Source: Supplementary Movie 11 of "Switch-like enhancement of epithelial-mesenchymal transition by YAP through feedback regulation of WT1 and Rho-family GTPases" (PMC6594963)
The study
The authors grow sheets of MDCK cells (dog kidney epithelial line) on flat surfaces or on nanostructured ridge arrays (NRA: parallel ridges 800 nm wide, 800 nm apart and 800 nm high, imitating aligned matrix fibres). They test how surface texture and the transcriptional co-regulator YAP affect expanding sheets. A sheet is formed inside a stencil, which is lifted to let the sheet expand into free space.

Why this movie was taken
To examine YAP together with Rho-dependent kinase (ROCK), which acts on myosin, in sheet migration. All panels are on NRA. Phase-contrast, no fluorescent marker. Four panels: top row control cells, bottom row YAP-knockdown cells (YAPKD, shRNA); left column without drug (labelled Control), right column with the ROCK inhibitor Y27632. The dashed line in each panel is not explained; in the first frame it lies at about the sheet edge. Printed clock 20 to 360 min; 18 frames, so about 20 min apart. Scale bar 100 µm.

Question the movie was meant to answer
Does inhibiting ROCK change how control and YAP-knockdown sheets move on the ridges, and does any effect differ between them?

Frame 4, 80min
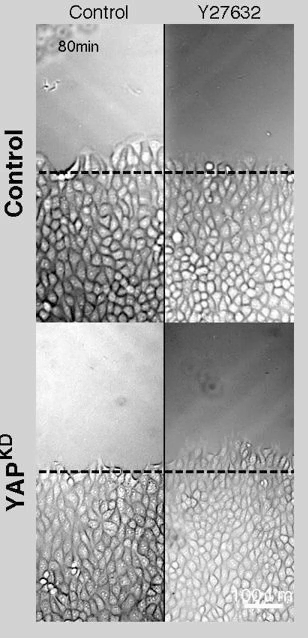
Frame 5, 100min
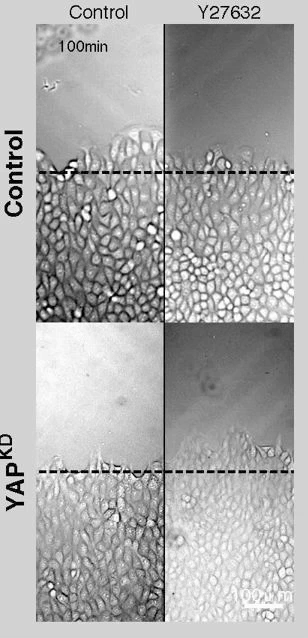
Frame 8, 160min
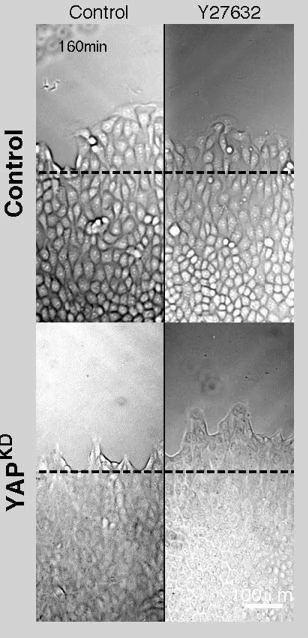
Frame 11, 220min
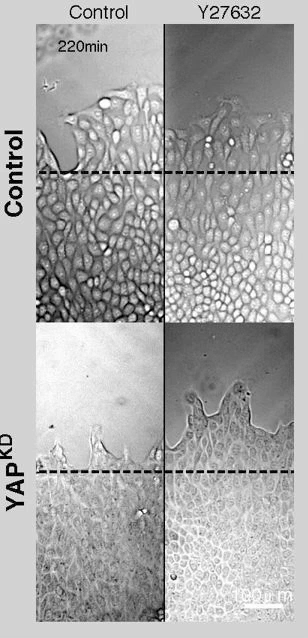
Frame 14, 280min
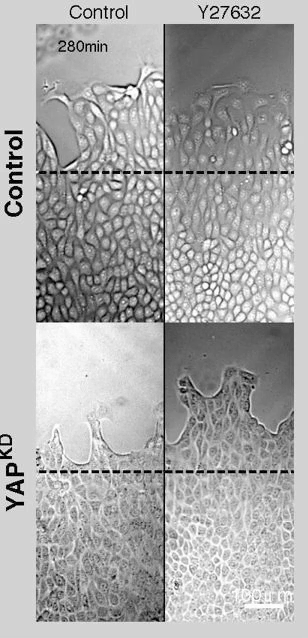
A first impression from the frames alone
Leader spacing looks similar with and without ROCK activity; only the filling between leaders differs. Frames: both knockdown edges begin with several small protrusions and sort into a few winners. By late frames the two main leaders are roughly 100-120 µm apart (my estimate by eye) in each sheet, although one edge is nearly empty between leaders and the other is filled to about 250 µm. Established: actomyosin cables and transmitted stress are usually thought to set finger spacing in MDCK sheets. Inference: if the spacing holds up, leader selection in low-YAP sheets may use a ROCK-independent length scale, with ROCK tension acting later on whether followers advance. There are only two fingers per field, so the match could be chance.

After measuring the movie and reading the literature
Matching finger spacing is no better than chance
Two cell fingers sit about 105 µm apart in the untreated low-YAP sheet and about 110, later 130 to 160 µm, apart in the drug-treated one, but gaps within the single untreated sheet range from about 100 to 175 µm, so one sheet of each kind cannot show that finger spacing ignores ROCK.

The claim that finger spacing ignores ROCK needs many leaders per condition; the movie offers one chosen pair in one sheet each, so the decisive test cannot be run. The checks that could be run speak against it.

YAP-depleted MDCK sheets on ridges send out finger-like leaders. The first reader noticed that two leaders in the untreated sheet and two in the ROCK-inhibited sheet seem equally far apart, although the ground between them is almost empty in one and filled in the other.

The filling difference is seen. Between 240 and 320 min the edge between leaders lies 7-28 µm beyond the line without drug and about 220-235 µm with Y27632. The authors report this rescue as migration speed in Supplementary Fig. 15c.

The equal spacing holds only early. At 120 min the pairs are about 107 and 108 µm apart. The untreated pair stays at 100-108 µm, while the treated tips spread to about 130-160 µm. The choice of pair also matters: each field holds a third finger at the right edge, and in the untreated sheet it outgrows the left one from about 260-280 min, putting the two tallest late leaders about 160 µm apart.

There is no independent repeat. All three other no-drug knockdown panels opened are the same sheet. Movie 5 shows it further left and adds a finger; the three gaps then run about 150-175, 100-108 and 155-170 µm, a wider spread than the difference between conditions.

A simple null makes the number unremarkable. Two random points in a 337-µm field average 112 µm apart; with three fingers per field and a 50-µm minimum gap, some pair agrees within 15 µm in 61% of simulations. If only one fixed pair is allowed, agreement within 15 µm happens in 12-14%, so the early match is mildly uncommon under that stricter null.

The edges also begin differently. At 80 min the treated front is already about 63 µm out, the untreated front shows separate bumps at the sites of later fingers. Inherited edge irregularity is possible but untested.

The passages, figures and supplement pages I looked at hold no finger-spacing measurement. The nearest opened study measured MDCK leader distance as 162 ± 30 µm and found that changing myosin contractility changes it with force correlation length; that was with normal YAP and without ridges.

Conclusion: the filling difference is seen in this one pair of sheets and already reported as speed. The similar spacing is a chance-level match; no cause was tested, and it does not support a ROCK-independent length scale.

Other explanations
1. A real ROCK-independent selection length in low-YAP sheets (about 5%). For: early pairs agree within about 5 µm (1 pair each). Against: choice of pair, spread within one sheet, later divergence.
2. ROCK inhibition does change spacing but the field is too narrow to show it (not exclusive of the chance reading; about 35%). For: blebbistatin altered leader distance together with force correlation length in MDCK on other substrates (PMC6110746); the treated tips end further apart. Against: one pair; ridges and low YAP may change the rule.
3. Finger sites inherited from the initial edge (loose cells, stencil irregularity). For: the no-drug fingers stand where bumps already were at frames 4-5. Against: no frames before release; the treated winners appear only at frames 5-6. Untested. Ridge period (1.6 µm) is far below finger spacing.
4. Processing artefact: focus and contrast change, but bar, dashed line and finger sites are stable; not the cause.

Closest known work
PMC6110746 (Vishwakarma 2018; opened) is nearest: MDCK leader-to-leader distance 162.4 ± 30.2 µm, matching force correlation length 170.5 ± 38.7 µm; blebbistatin and calyculin A change both together. Same: MDCK leaders and contractility. Differs: no ridges, YAP not altered, blebbistatin rather than Y27632, many leaders measured. It is evidence against contractility-independent spacing. What would be left as new is spacing under ROCK inhibition in low-YAP sheets on ridges, which this movie cannot measure.
PMC6594963 (source; opened): speeds and velocity correlation length, no spacing found.
PMC13404738 (abstract opening only, not opened): Rho kinase inhibition in gap closure.
Searches found no paper measuring leader spacing with ROCK inhibition in YAP-depleted sheets; papers outside the open set were not checked.

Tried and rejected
Edge tracing as sole measure: it is inflated under T-shaped overhangs and caught by an out-of-focus spot in Y27632 frames 10-12, so tips were also read on a pixel grid. Movies 5, 6 and 8 as replicates: rejected, same no-drug sheet. A first frame-by-frame registration to Movie 5 failed (r 0.42-0.64, and the wrong-panel control scored as high) because the template reached beyond the shared area; the narrower template in a check gave r 0.90-0.93 at a fixed offset, with all controls at 0.64 or below. Rac1/TRIO inhibitor knockdown panels (Movie 8) and Movie 7 show irregular protrusions by eye but have no ROCK arm.

